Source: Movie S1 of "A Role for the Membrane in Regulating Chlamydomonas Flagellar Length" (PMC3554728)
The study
The author examines how supply and loss of flagellar membrane relate to flagellar growth and maintenance in the green alga Chlamydomonas reinhardtii. One approach is to disrupt the Golgi and secretory pathway with the drug Brefeldin A (BFA) and measure flagellar length.

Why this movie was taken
It belongs to a set of four time-lapse recordings following individual living cells without BFA or with 18, 36 or 54 µM BFA. By caption and file order this is the recording without drug; no label in the frames confirms the treatment. The cells are pf16, a mutant with paralysed flagella, chosen to minimise movement. They were placed on a slide in medium with 2.5% agar and filmed by phase contrast (40× or 63× lens) under low illumination. There is no fluorescent marker and one panel. Frames are 1 min apart, for 120 min. No scale bar or clock is shown.

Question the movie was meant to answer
What, if anything, happens to the length and attachment of flagella on individual cells during the recording?

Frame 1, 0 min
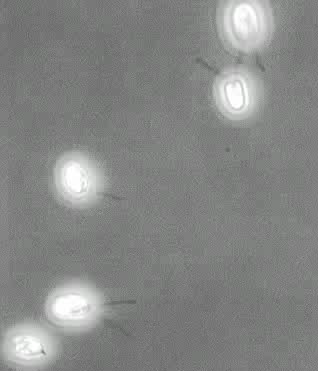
Five *Chlamydomonas* cells rest in agar, and some still carry extended flagella. Each cell normally builds two, from basal bodies at its anterior end. A flagellum is a microtubule axoneme inside its own membrane, and other work shows that its length is a balance: intraflagellar transport carries tubulin and other parts to the tip, where the axoneme steadily turns over, while membrane arrives largely from Golgi-derived vesicles and is lost, partly by shedding of small vesicles. BFA attacks that supply. This recording, apparently the drug-free one, asks whether cells hold length and attachment when the supply is intact. The pf16 mutation affects a central-pair protein and paralyses beating, but leaves assembly possible; surface gliding could still occur.

At the start, the lower of the two left-hand cells bearing flagella shows both, one sharp and straight, the other fainter and probably tilted out of focus. The cell above it shows only one; its partner may be out of the focal plane or under the bright phase halo. Flagella also project around the upper pair, but the cells lie so close that ownership is uncertain. The corner cell shows none clearly. The halo hides flagellar bases, so visible length is a minimum, and one frame cannot distinguish stable flagella from growing or shortening ones.

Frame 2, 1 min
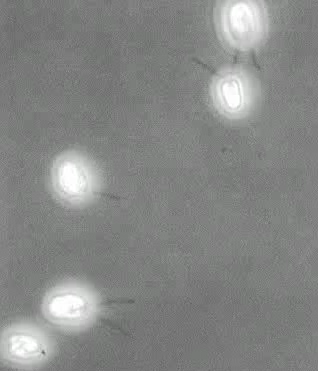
The cells keep their flagella attached over this minute, and no flagellum measurably grows or shortens. All five cells shift together by about the same small amount and in the same direction, so the field drifted and no cell glided. In other work, cells with two flagella glide at about 0.9 µm per second and cells with one at about 1.5 (PMC3679542), which would carry a cell several body lengths in a minute.

The lower left-hand cell still holds both flagella at the same angle, and its neighbour still shows one, whose faint tip is slightly easier to trace, probably through focus. Unchanged length does not mean an idle flagellum: tip turnover and membrane exchange can continue when gain matches loss, and one minute is too short to reveal a small imbalance.

In the upper pair, two short processes now trace more clearly to the uppermost cell, so they are probably its two flagella, with the oblique one belonging to the cell beneath.

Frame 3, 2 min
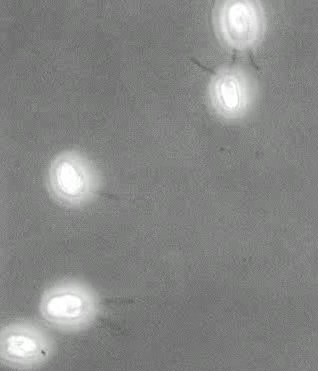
The cells keep their flagella attached, and no change in length can be established over this minute. The single flagellum on the upper left-hand cell now traces less far, but it has faded along its whole length, and both flagella of the cell below have blurred too. In the upper pair, by contrast, the oblique flagellum has become crisper. Opposite changes in neighbouring cells fit a small shift or tilt of the focal plane better than resorption. In other work, even induced resorption typically removes only a fraction of a micrometre per minute, too little to explain so abrupt a loss of the visible tip.

The lower left-hand cell's sharper flagellum still reaches about as far from the body as before, consistent with assembly and disassembly in near balance, though two minutes cannot test that. All five cells again shift together, so none is gliding independently.

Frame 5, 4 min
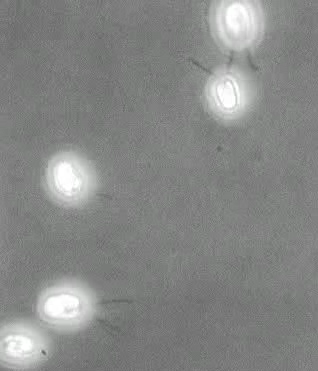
The cells still keep their flagella attached, and the lower left-hand cell gives the clearest sign that length is holding. Both its flagella have sharpened again, and the straighter one ends about as far from the cell body as at 2 min. This recovery supports the earlier reading that its blurring was a focus effect, not disassembly. The oblique flagellum in the upper pair also keeps its reach, as do the two short ones beside it, consistent with near balance between assembly and loss.

The upper left-hand cell is less certain. Its flagellum is now darker near the body but traces slightly less far than at 2 or 3 min, so general fading no longer explains the shorter trace. The cell's bright interior also changes outline, so a slight roll or tilt may have taken the tip out of focus. Slow shortening remains possible, but only a continued decline would support it. Shared drift continues, with no independent gliding.

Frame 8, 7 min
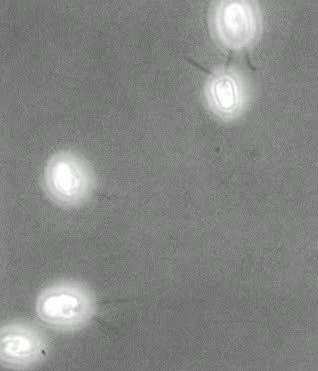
The cells go on holding their flagella, and the three minutes weaken the case for slow shortening in the upper left-hand cell. Its single flagellum still emerges from the halo and reaches about as far as at 4 min, with no progressive decline in between. The earlier loss of visible tip therefore looks more like a small roll or focus change than resorption, though a slow loss is still not excluded.

The lower left-hand cell keeps both flagella. The straighter one's distal part is paler now, but a faint trace continues beyond the dark portion, so the axoneme has probably tilted out of focus. In the upper pair, the oblique flagellum traces slightly farther while the two short ones hold their reach. That small gain is within the variation focus has already caused and is not evidence of growth. Tip assembly and membrane supply are probably still matching loss, but no flux is visible here.

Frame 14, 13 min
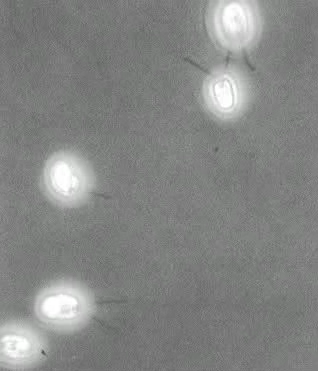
The cells held their flagella through these six minutes, and slow shortening in the upper left-hand cell now looks less likely. Its flagellum nearly faded from view around 10 to 12 min, then returned dark at 13 min, reaching at least as far from the body as at 7 min. An axoneme losing subunits at its tip should not regain reach so abruptly, so tilt or focus explains the fading better. The lower left-hand cell's straighter flagellum also paled and resharpened, with its dark part ending at about the same distance; its partner stays attached but too faint to measure.

In the upper pair, the oblique flagellum keeps its reach. One short flagellum of the uppermost cell, hooked near its tip at 7 min, is straighter from about 11 min, without clear loss of length. Tilting or passive flexing could do this, as could a residual movement of the paralysed flagellum. Gain and loss still appear balanced.

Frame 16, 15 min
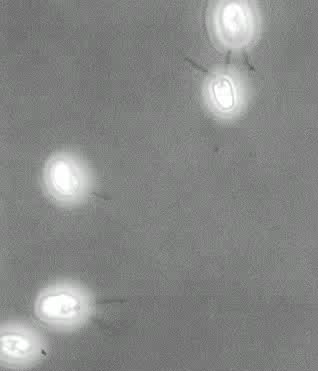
The cells still hold their flagella, with no measurable growth, shortening or detachment over these two minutes. The lower left-hand cell's straighter flagellum ends at about the same distance from the body throughout, as do the upper left-hand cell's single flagellum and the oblique one in the upper pair. The uppermost cell also keeps both short flagella. The lower left-hand cell's second flagellum has blurred to a smudge by 15 min, but it was already faint and image compression is coarser in this frame, so its fading says nothing about disassembly.

Fifteen minutes of stable reach argues against rapid resorption, but tests the balance only weakly. In other work, when intraflagellar transport is switched off in a temperature-sensitive kinesin mutant, flagella shorten over hours. A comparable deficit here would probably have removed only a fraction of a micrometre so far, too little to separate from focus variation. The remaining recording is the stronger test.

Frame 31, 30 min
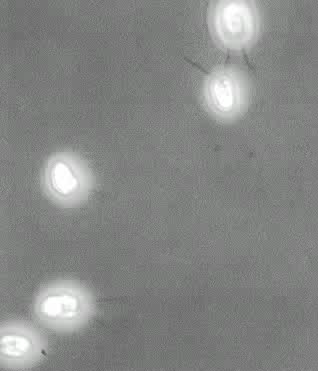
The cells that can still be measured nearly hold flagellar length through these 15 minutes, but the upper left-hand cell may have begun to lose some. The outer stretch of its flagellum fades from about 18 min, several minutes before the part next to the halo, and by 30 min only a trace remains beside the halo. Fading from the tip inward is what resorption would produce, although a flagellum tilting out of the focal plane can also disappear tip first. Shortening or detachment cannot be excluded unless the flagellum returns.

The cell below shows that focus is also changing: its straighter flagellum pales, yet reaches about as far at 30 min. Its second flagellum, a smudge at 15 min, became traceable again by 20 min, so it had not been lost. In the upper pair, the oblique flagellum keeps nearly its full reach and both short ones stay attached, consistent with assembly and membrane supply still matching loss there.

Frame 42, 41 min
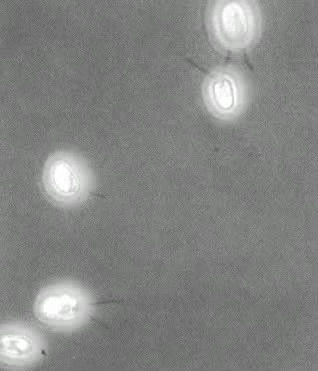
The upper left-hand cell has kept its flagellum: it is dark again by 32 min. In other work, a severed flagellum regrows at only a few tenths of a micrometre per minute at first, so it could not have been replaced and cleared the halo within two minutes. That rules out the detachment left open at 30 min. It does not regain its full reach, however. Already at 32 to 35 min it ends somewhat nearer the body than at 13 to 15 min, and by 41 min its outer stretch has faded while the inner part stays dark. The deficit is about a fifth of the part that clears the halo, roughly 1 µm if the cell body is about 10 µm long. Slow net loss is therefore plausible here, with a change of tilt as the alternative.

The lower left-hand cell again shows both flagella, the straighter ending about where it did at 30 min, give or take focus. The oblique flagellum in the upper pair ends at most slightly nearer its cell, and the two short ones keep their reach. In these cells, assembly and membrane supply still nearly match loss, though a slow deficit could remain hidden.

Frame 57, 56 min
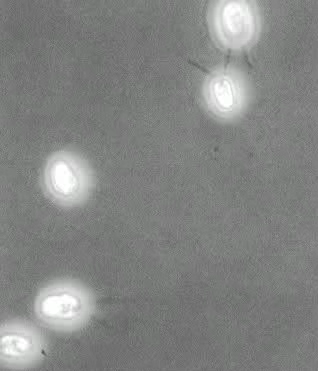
The cells now give the first sign of flagellar loss in the upper pair. The outer end of the oblique flagellum pales from about 47 min while its inner shaft stays equally dark, and by 53 to 56 min it ends nearer its cell than at any earlier time. The shift since 45 min is under a tenth of the visible part, so it is small, but it runs in one direction. One short flagellum of the uppermost cell also traces less far, though it pales along its whole length around 53 to 56 min, which tilt or focus could explain. Its partner traces farther across the neighbour's halo, more likely through visibility than growth.

The upper left-hand cell has again become unreadable. Its already shortened trace stays fairly dark to about 51 min and is almost lost by 54 to 56 min, so detachment or a late shortening cannot be excluded unless it returns. In the lower left-hand cell, the outer part of the straighter flagellum fades from about 46 min while the inner part remains, and its second flagellum persists as a smudge. Turnover may thus be slightly outrunning assembly or membrane supply, but blur is growing too and neither flux is visible.

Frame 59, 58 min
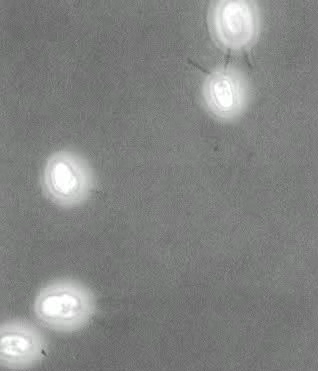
The upper left-hand cell has probably kept its flagellum: a faint, short trace emerges again beside its halo at 58 min, after only a hint at 57 min. Regrowth since it was lost from view is too slow to explain this, so the trace weakens the case for detachment left open at 56 min. It is too faint to give a length, however, and a partial shortening remains possible.

The cell below changes the opposite way, both flagella becoming fainter, the straighter one mainly over the outer part that had already been fading. Neighbouring cells changing in opposite directions fit a slight tilt of cells or focal plane better than a sudden shared loss of axoneme. In the upper pair, the oblique flagellum ends about where it did at 56 min, so still short of its reach around 45 min, and the uppermost cell's two short flagella remain attached, one now crisper. Two minutes are too few to show whether the slow loss continues.

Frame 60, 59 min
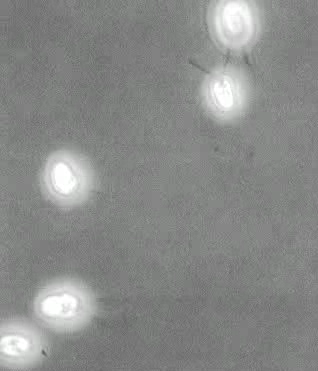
The cells show no detachment of flagella over this minute. In the upper pair, the oblique flagellum ends about where it did a minute ago, and the uppermost cell keeps both short flagella. These look less crisp, and both trace less far. That is too abrupt for resorption, and the whole field brightens in this frame, so an optical change probably accounts for most of it.

The left-hand cells remain hard to read. The upper one's faint trace is again close to the background, so attachment there is likely but not secure. The cell below shows only a weak stretch of its straighter flagellum beside the halo and a smudge of the second. Resorption would not normally remove that much axoneme in a minute. Only the upper pair gives useful evidence now, and there the oblique flagellum has lost a little reach since about 45 min.

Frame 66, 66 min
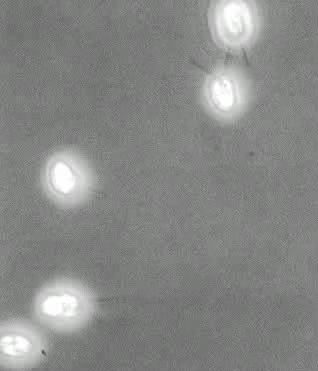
The upper pair loses flagellar reach over these seven minutes. The outer end of the oblique flagellum, already pale at 59 min, fades completely by about 65 min while the shaft nearer the cell stays dark, so it now ends roughly a fifth of its visible length short of where it ended in the first half hour. One short flagellum of the uppermost cell likewise loses its outer part, and both stay attached. Tip-inward loss is what net disassembly would produce, but the field is also blurrier, so a focus contribution remains possible.

The lower left-hand cell has kept its straighter flagellum: the shaft gradually reappears from about 62 min and is dark again by 64 to 66 min, in its earlier direction. A shaft this long, much of it hidden by the halo, could not have regrown in seven minutes at the rates known from other work, so its near disappearance at 58 to 59 min was mainly a focus or tilt effect. Its outer part has not come back, and the second flagellum is at most a smudge. The upper left-hand cell shows a faint, slightly curved trace at its flagellum's former site around 63 to 65 min, nearly gone again at 66 min, which modestly favours a retained, tilted flagellum.

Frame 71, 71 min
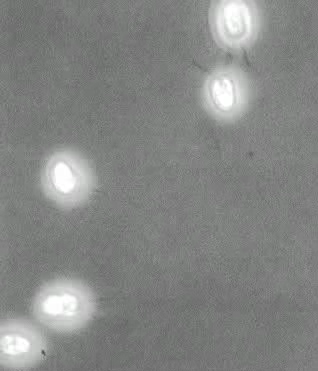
The upper pair continues to show shortened flagella. The oblique one is paler and its end lies slightly nearer its cell again, about a quarter of its visible length short of the first half hour and beyond any earlier focus variation. Both short flagella of the uppermost cell stay attached, one of them too pale to measure. Blur is still considerable, so a tilted tip could account for part of this.

The upper left-hand cell now more clearly still bears a flagellum: short dark traces appear beside its halo at the old site in several frames from 68 to 71 min. Enough time has passed since 56 min that regrowth after detachment is not excluded by rate alone, but the intermittent traces at the same site since 58 min favour a retained, tilted flagellum. Its full length remains unreadable.

The lower left-hand cell changes the opposite way: its straighter flagellum pales from 69 min, the distal part fading first, and is only a hint at 71 min. That is too fast for ordinary resorption and repeats the fading that reversed after 59 min. Slow net loss from the upper pair, with assembly lagging slightly behind turnover, is becoming the likelier reading.

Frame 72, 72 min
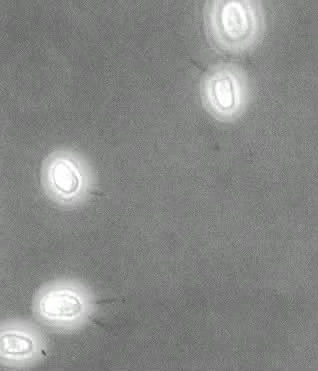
The cells on the left have kept their flagella: three shafts become readable within this one minute, far faster than assembly could build them. The lower cell again shows both. Its straighter shaft ends well short of where it ended at 32 to 41 min, and a dark spot lies beyond it across a narrow gap, near the place its tip occupied at the start. The spot could be an in-focus tip, something left behind as the shaft shortened, or a particle in the agar. The second flagellum, at most a smudge at 66 min, was also retained.

The upper left-hand cell's flagellum is a distinct dark shaft at its old site, which further favours continuous attachment, but it too ends nearer the body than at 41 min.

Cell outlines sharpen across the field, so focus has changed, yet the oblique flagellum of the upper pair still ends where it did at 71 min, short of its earlier reach. Blur alone therefore does not explain its loss. The uppermost cell's short flagella sink almost from view, probably through the same focal change. Flagella on three cells being shorter than half an hour ago fits a slow net loss, with tilt as the alternative.

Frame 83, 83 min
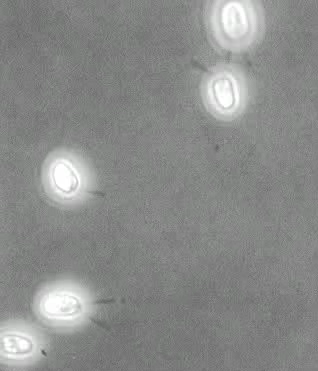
The cells keep their flagella through these 11 minutes, one of the more readable stretches so far, and most hold the shorter reach they had at 72 min. The upper left-hand cell's flagellum stays dark throughout and ends at nearly the same distance from the body, so its long fading was most likely tilt rather than detachment. The uppermost cell's two short flagella, almost lost at 72 min, are visible again by 74 min, far too soon for regrowth. Its neighbour's oblique flagellum blurs but keeps its end point.

The lower left-hand cell retains both flagella, but the straighter shaft appears still to be shortening. Its end draws slowly back toward the body, by roughly half a micrometre if the cell is about 10 µm long, while the spot beyond it stays put, so the gap widens. A fixed spot with a retreating shaft argues against one continuous flagellum merely crossing the focal plane, though it does not exclude it; a particle in the agar or material shed at the tip fits better. In other work, particles bound to the flagellar membrane are often carried along it, but this one shows no such travel. Loss seems to outrun assembly slightly in this flagellum and to be nearly matched elsewhere.

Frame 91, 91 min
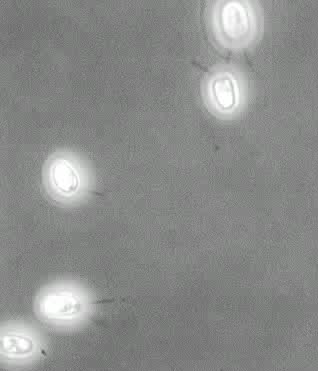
The cells keep their flagella attached over these eight minutes, with no growth and little further loss. The upper left-hand cell's flagellum looks thinner and paler by 91 min but ends at about the same distance from the body, and the oblique flagellum in the upper pair also holds the shorter reach it has had since about 70 min. The uppermost cell keeps both short flagella; one traces more continuously now, more likely through focus than growth.

The lower left-hand cell's straighter shaft ends about where it did at 83 min or marginally nearer the body, and the spot beyond it has not moved. Other isolated specks in the agar are equally still, so a trapped particle remains as plausible as material left at the former tip. Its second flagellum fades unevenly, is still traceable at 90 min, then shrinks to a smudge at 91 min. That is too abrupt for resorption and coincides with coarser compression. Loss has therefore slowed or paused in the readable flagella, as if assembly were again nearly matching turnover at a shorter length.

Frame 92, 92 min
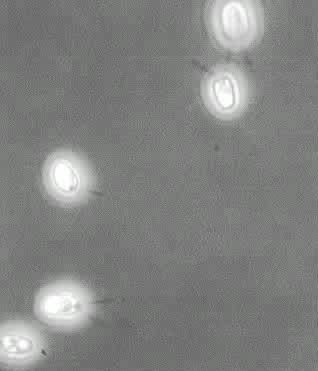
The cells show no measurable growth, shortening or detachment of flagella over this minute. The upper left-hand cell's flagellum and the lower cell's straighter one both blur, yet each ends at about the same distance from its body, and the spot beyond the straighter shaft stays put. The lower cell's second flagellum, a smudge at 91 min, is now a faint oblique trace at its old site. That weakly supports its being retained, but it is too faint to measure.

In the upper pair, the oblique flagellum keeps its end point and the uppermost cell's two short flagella remain in place, though softer. The simultaneous softening in separate cells, without any tip retreating, fits a small focus change and coarse compression better than axoneme loss. One minute adds little to the test of balance: it does not reveal whether the slow loss seen since about 45 min has stopped.

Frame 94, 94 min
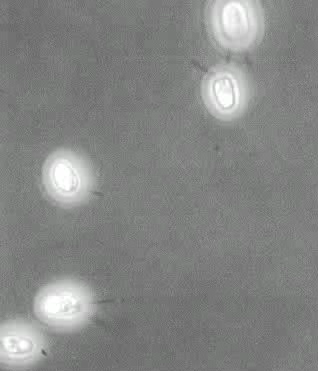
The cells show no measurable growth, shortening or detachment of flagella over these two minutes. In the upper pair, the oblique flagellum holds its end point. The uppermost cell's two short flagella change in opposite ways: the one pointing straight at its neighbour becomes darker and crisper by 94 min, while its partner pales. A failing supply of tubulin or membrane would be expected to affect both flagella, since they share one cell body, so a slight tilt that brings one into focus and the other out is more likely.

The lower left-hand cell's straighter flagellum sharpens again and ends where it did, and its second one shows more clearly at 93 min before fading to a smudge. That brief return strengthens the case that it was retained after 91 min, though it gives no length. The upper left-hand cell's flagellum also keeps its reach. Over so short a time assembly and loss look matched, but at lengths below those of the first half hour.

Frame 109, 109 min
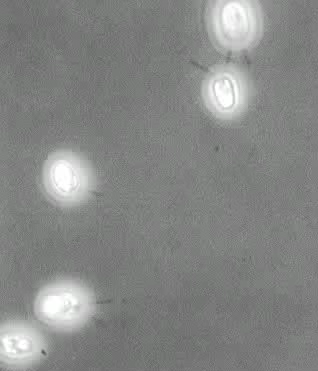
The cells keep all their visible flagella attached through these 15 minutes, and some shorten slightly further. In the upper pair, the oblique flagellum ends where it did at 94 min, now as a thinner, crisper line. The uppermost cell's partner flagellum, pale at 94 min, is darker by 109 min, so tilt or focus explains its paleness, yet its end now lies a little nearer the cell. The upper left-hand cell's flagellum softens around 107 to 109 min but remains traceable. In the lower cell, the straighter shaft has drawn slightly farther from the fixed spot, and the second flagellum is again only a short smudge.

The duration now makes this a better test. In other work, flagella begin to shorten at a constant rate as soon as intraflagellar transport stops (PMC11169674). Here the oblique flagellum has lost about a quarter of its visible length since the start, most of it between about 47 and 70 min, and little since. At similar overall sharpness, around 40 and 105 min, all five flagella that can be followed from the start end nearer their cells at the later time. Net loss has therefore probably occurred, but slowly and with pauses, so assembly has mostly kept pace.

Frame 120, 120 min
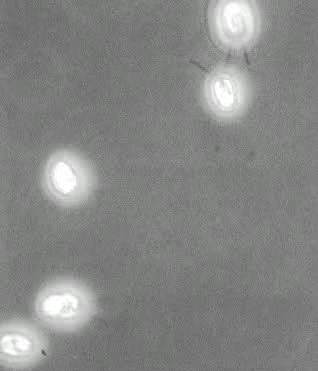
The cells end the recording with their readable flagella attached but shorter than at the start. In the upper pair, the oblique flagellum is crisp from halo to tip and ends where it did at 109 min, about a quarter of its visible length short of its first half hour. The uppermost cell's partner flagellum is also a crisp line rather than a blur, and it has lost roughly a third of the length seen early on. Tilt steep enough to foreshorten them that much should have blurred their tips, so real axoneme loss is the likelier explanation.

On the left, both cells' flagella remain readable to 113 min, fade abruptly by 115 min and are barely traceable at 120 min. The spot beyond the lower cell's straighter shaft fades too, and below the upper pair one agar speck pales as another emerges. Specks cannot resorb, so a focal shift explains these late changes best, and the left-hand flagella cannot be measured at the end.

Over two hours, tip disassembly or membrane loss has probably slightly exceeded supply, by perhaps 1.5 µm in the oblique flagellum if cells are about 10 µm long. Neither flux is visible, hidden bases leave total length unknown, and only a few cells were readable.

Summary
*Chlamydomonas* maintains flagellar length by balancing delivery of tubulin and membrane against turnover and loss. None of those fluxes is visible here; only their net result is. Four cells show flagella, and none glides independently. The upper pair keeps its flagella attached to 120 min. The left-hand cells' flagella repeatedly fade and return (for example 59 to 72 min), mainly through focus or tilt, and cannot be measured at the end.

Beneath those fluctuations, all five flagella that can be followed end progressively nearer their cells. The oblique flagellum loses about a quarter of the part that clears the halo, mostly between about 47 and 70 min, and then holds nearly steady. One flagellum of the uppermost cell loses about a third. The left-hand flagella lose as much or more by 113 min, less securely. The losses are probably about 1.5 to 3 µm if cells are about 10 µm long. Comparing times of similar sharpness, around 40 and 105 min, gives the same direction in all five. Tilt could contribute, but the upper pair's flagella are crisp to their tips at 120 min, which favours real shortening.

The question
The movie answers partly. Attachment is clearest in the upper pair, whose flagella are still in place at 120 min. I saw no detachment, but the left-hand cells cannot be scored after about 115 min, and the corner cell never showed a flagellum. There was no rapid or complete resorption; instead flagella probably shortened slowly and partially. The companion recordings differ clearly: at 18 and 54 µM BFA, four of five flagella followed in the same way lost their whole visible shaft within about 70 to 105 min, and the fifth was reduced to a stub. If drug-free, this recording sets a baseline of retained flagella with modest shortening, so not all loss in the drug movies need come from BFA. Hidden bases, changing focus, few cells and the lack of a scale bar prevent firm values.

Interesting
1. Flagella on separate cells lose reach in the same recording, the oblique one mostly in a single phase before it nearly stops. A shared stress, such as confinement, low oxygen or light, could make loss briefly exceed assembly until a shorter balance is reached; progressive tilt is the alternative. Confidence in shortening is moderate, in its cause low. Focal stacks with a membrane or axoneme marker, in perfused and sealed chambers, would test it.

2. From 72 min, a spot lies beyond a gap from the lower left-hand cell's straighter shaft, almost where its tip ended at the start. The spot stays fixed to 113 min while the shaft end draws back, widening the gap. It could be material left behind by a shortening flagellum, an agar particle that was already beside the tip, or an in-focus tip. Confidence in shedding is low. Labelling membrane and tubulin, then imaging through focus, would distinguish them.

3. One short flagellum of the uppermost cell, hooked at 7 min, was straighter from about 11 min. This could be residual motility despite the *pf16* defect, passive bending or tilt. Confidence in active motion is low. Faster imaging, compared with a mutant lacking dynein-driven movement, would test it.

